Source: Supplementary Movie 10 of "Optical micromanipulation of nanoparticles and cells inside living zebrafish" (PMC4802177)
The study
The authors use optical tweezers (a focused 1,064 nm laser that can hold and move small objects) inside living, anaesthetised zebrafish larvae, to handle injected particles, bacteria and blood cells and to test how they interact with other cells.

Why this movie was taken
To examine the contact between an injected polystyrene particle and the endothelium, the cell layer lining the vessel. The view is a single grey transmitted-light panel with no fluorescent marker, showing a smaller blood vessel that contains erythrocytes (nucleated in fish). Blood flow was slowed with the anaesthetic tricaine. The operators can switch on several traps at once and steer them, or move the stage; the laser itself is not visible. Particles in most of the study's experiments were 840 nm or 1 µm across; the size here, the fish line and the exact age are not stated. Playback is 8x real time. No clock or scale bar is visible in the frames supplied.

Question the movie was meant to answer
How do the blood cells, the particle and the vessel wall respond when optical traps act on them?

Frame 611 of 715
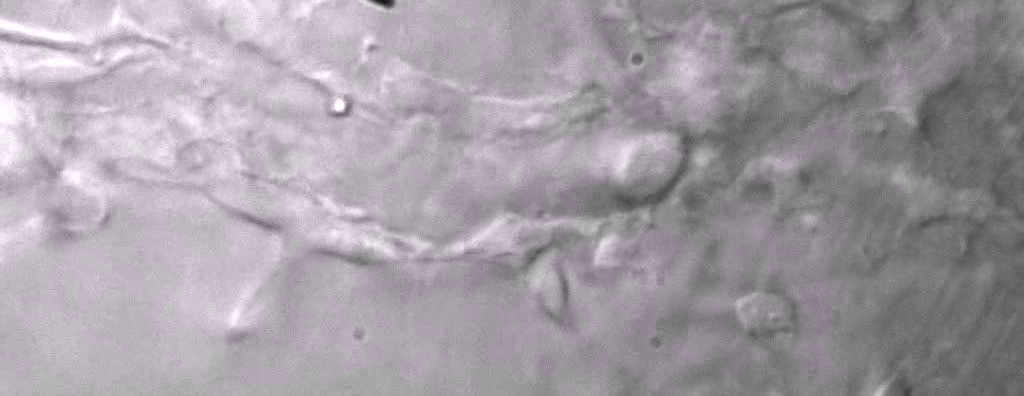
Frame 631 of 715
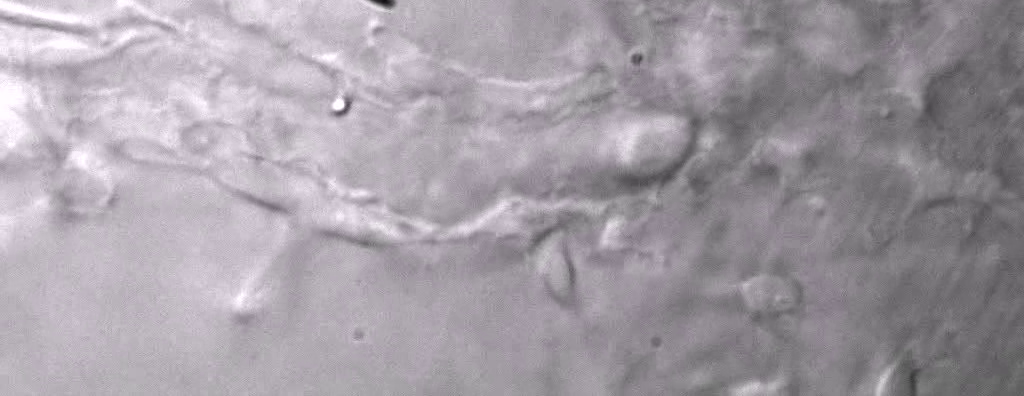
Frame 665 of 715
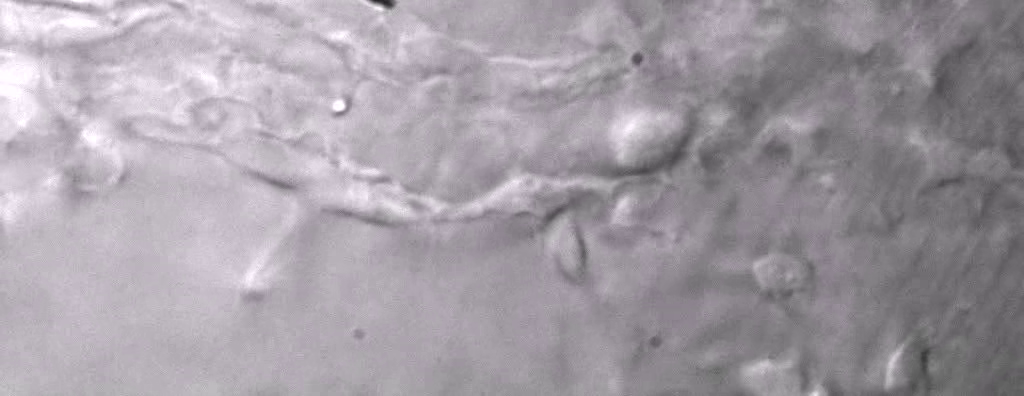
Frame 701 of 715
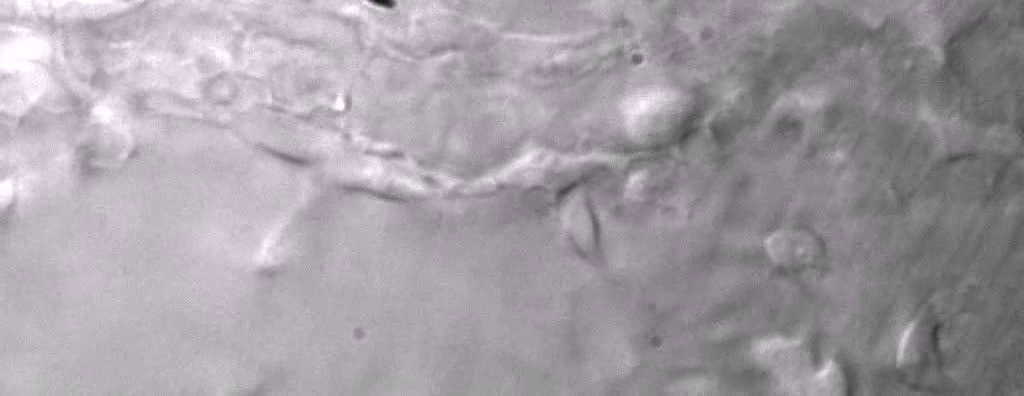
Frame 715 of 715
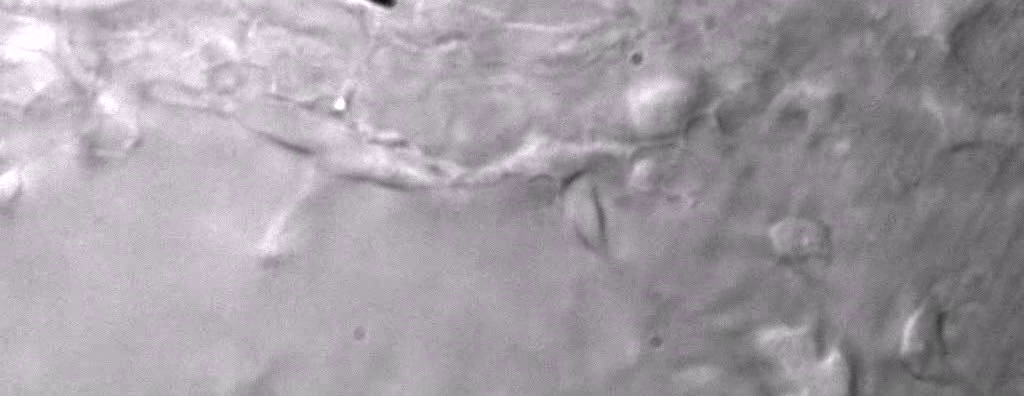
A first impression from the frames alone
Cone in the endothelium that narrows into a lengthening strand, probably a membrane tether. Seen: the bead keeps its place in the optics while both walls and the outside cells move past. A dark wedge forms between wall and bead, then draws out into a fine line that fades as it lengthens to a few bead diameters. No snap-back is seen before the movie ends. Known: beads held in optical traps pull thin tethers from cultured cells. Inference: the particle is bonded to the luminal membrane of a living vessel and draws out a tube. If so, adhesion and membrane mechanics can be probed in vivo. Without a membrane label, a fold or cell border in focus remains possible.

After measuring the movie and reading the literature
Trapped bead pulls thread from vessel wall
In one filmed pull inside a living zebrafish, a laser-held bead stuck to a vessel wall stays joined to it by a thin thread about four micrometres long, which is the result the authors filmed and published.

What cannot be tested comes first. Movie 10 has no trap release, no membrane or actin label and no force record, and it shows one bead pulled once. The absence of snap-back therefore says nothing, and "membrane tube" is an inference.

What is seen: between frames 613 and 715 the bead stays within about 2 pixels in the camera while both walls and the outside cells shift together by 74 pixels vertically and 33 horizontally. With the tissue held still, the bead leaves the upper wall, a dark wedge remains there, and a fine dark line joins wedge to bead. The distance from wedge to bead grows from 1.7 to about 4.4 µm, using the scale bar of Figure 3.

From frame 683, in 8 of 8 windows, the line is darker (7.4-12.9 grey levels) than the same tissue line before the pull (2.3-3.7), and 5 of 6 displaced lines stay at or below 6.4. A focus proxy is flat. Several measurements go the other way. Before 683 the control is weak and at 667 it beats the strand. The sixth displaced line is as dark as the strand. Contrast does not fade steadily. The line does not visibly swing, and its bead end is poorly resolved.

A membrane tether from the endothelial cell remains the best explanation, at about 90%. An existing fold is the main rival. It is disfavoured because the line was missing before the pull with unchanged focus. Recoil, missing here, is seen in one other bead: in Movie 3 it is lost from the trap and returns about 74 pixels within nine frames, to some 15-20 pixels from its first site. No strand is visible there. One tube, several tubes or an actin-containing protrusion cannot be told apart.

The source paper reports this event. Figure 3a marks the strand with arrows and its legend calls it a tethering nanotube. The text claims the first active formation of nanotubes in a living multicellular organism and counts tethers in 1 of 30 bare and 4 of 30 PEG-coated beads. Figure 1a shows recoil, Figure 2c infers an unseen tube to a macrophage, and Supplementary Figure 6 counts tethers with heparin. Tethers pulled from cultured cells were also known.

What is left is numbers from one pull: strand length, apparent width, and a wedge tip that stays at rows 93-96 after frame 649 while the bead moves 44 rows further. That tip depends on the threshold and may be fixed by an existing line. The first reader's core observation and interpretation were right, but already published.

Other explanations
1. Existing fold or cell border uncovered or coming into focus, about 5%. For: the line does not swing in rows 106-112, and a curved border lies just to its right. Against: not present along that line before the pull (8 of 8 windows from 683) and focus proxy flat; little swing is expected anyway because the bead moves nearly along the line's own axis (inference).
2. Bead shading or diffraction tail, about 1%. For: the bead's dark side faces the line and the bead end is not separated from it. Against: trough measured in the 15-60% section nearest the wall.
3. Thicker actin-containing protrusion, several tubes, or an extracellular strand, about 3%. Untested; transmitted light cannot separate them.
4. Splice or compression artefact, under 1%. No jump after 613 in the tracking.

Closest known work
PMC4802177 (source paper; opened): nearest. Same movie, event and interpretation. Left over: only the length, width and wedge-tip numbers from one pull.
PMC3701085 (opened, keyword passages): trap-pulled tethers from cultured brain cells and macrophages, neuron tether radius about 75 nm; same mechanism, in vitro, with force.
PMC8230032 (opened, keyword passages; review): leukocyte tethers in vessels, and endothelial tethers pulled in vitro; diameter 110-200 nm; not trap-pulled in an animal.
PMC9887938 (search abstract only): tethers from cultured neurons and fibroblasts.

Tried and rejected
Upper-wall template containing the bead locked on to the bead; replaced. Fading with length: rejected, depth goes down, up, down. Swing of the line with the bead as a test of attachment: run, uninformative because the bead moves nearly along the line. Late 1-2 px bead shift toward the anchor as a force signal: not used, since bead image, strand and opposite wall merge. Movie 3 tracking failed with a small search window and was repeated.

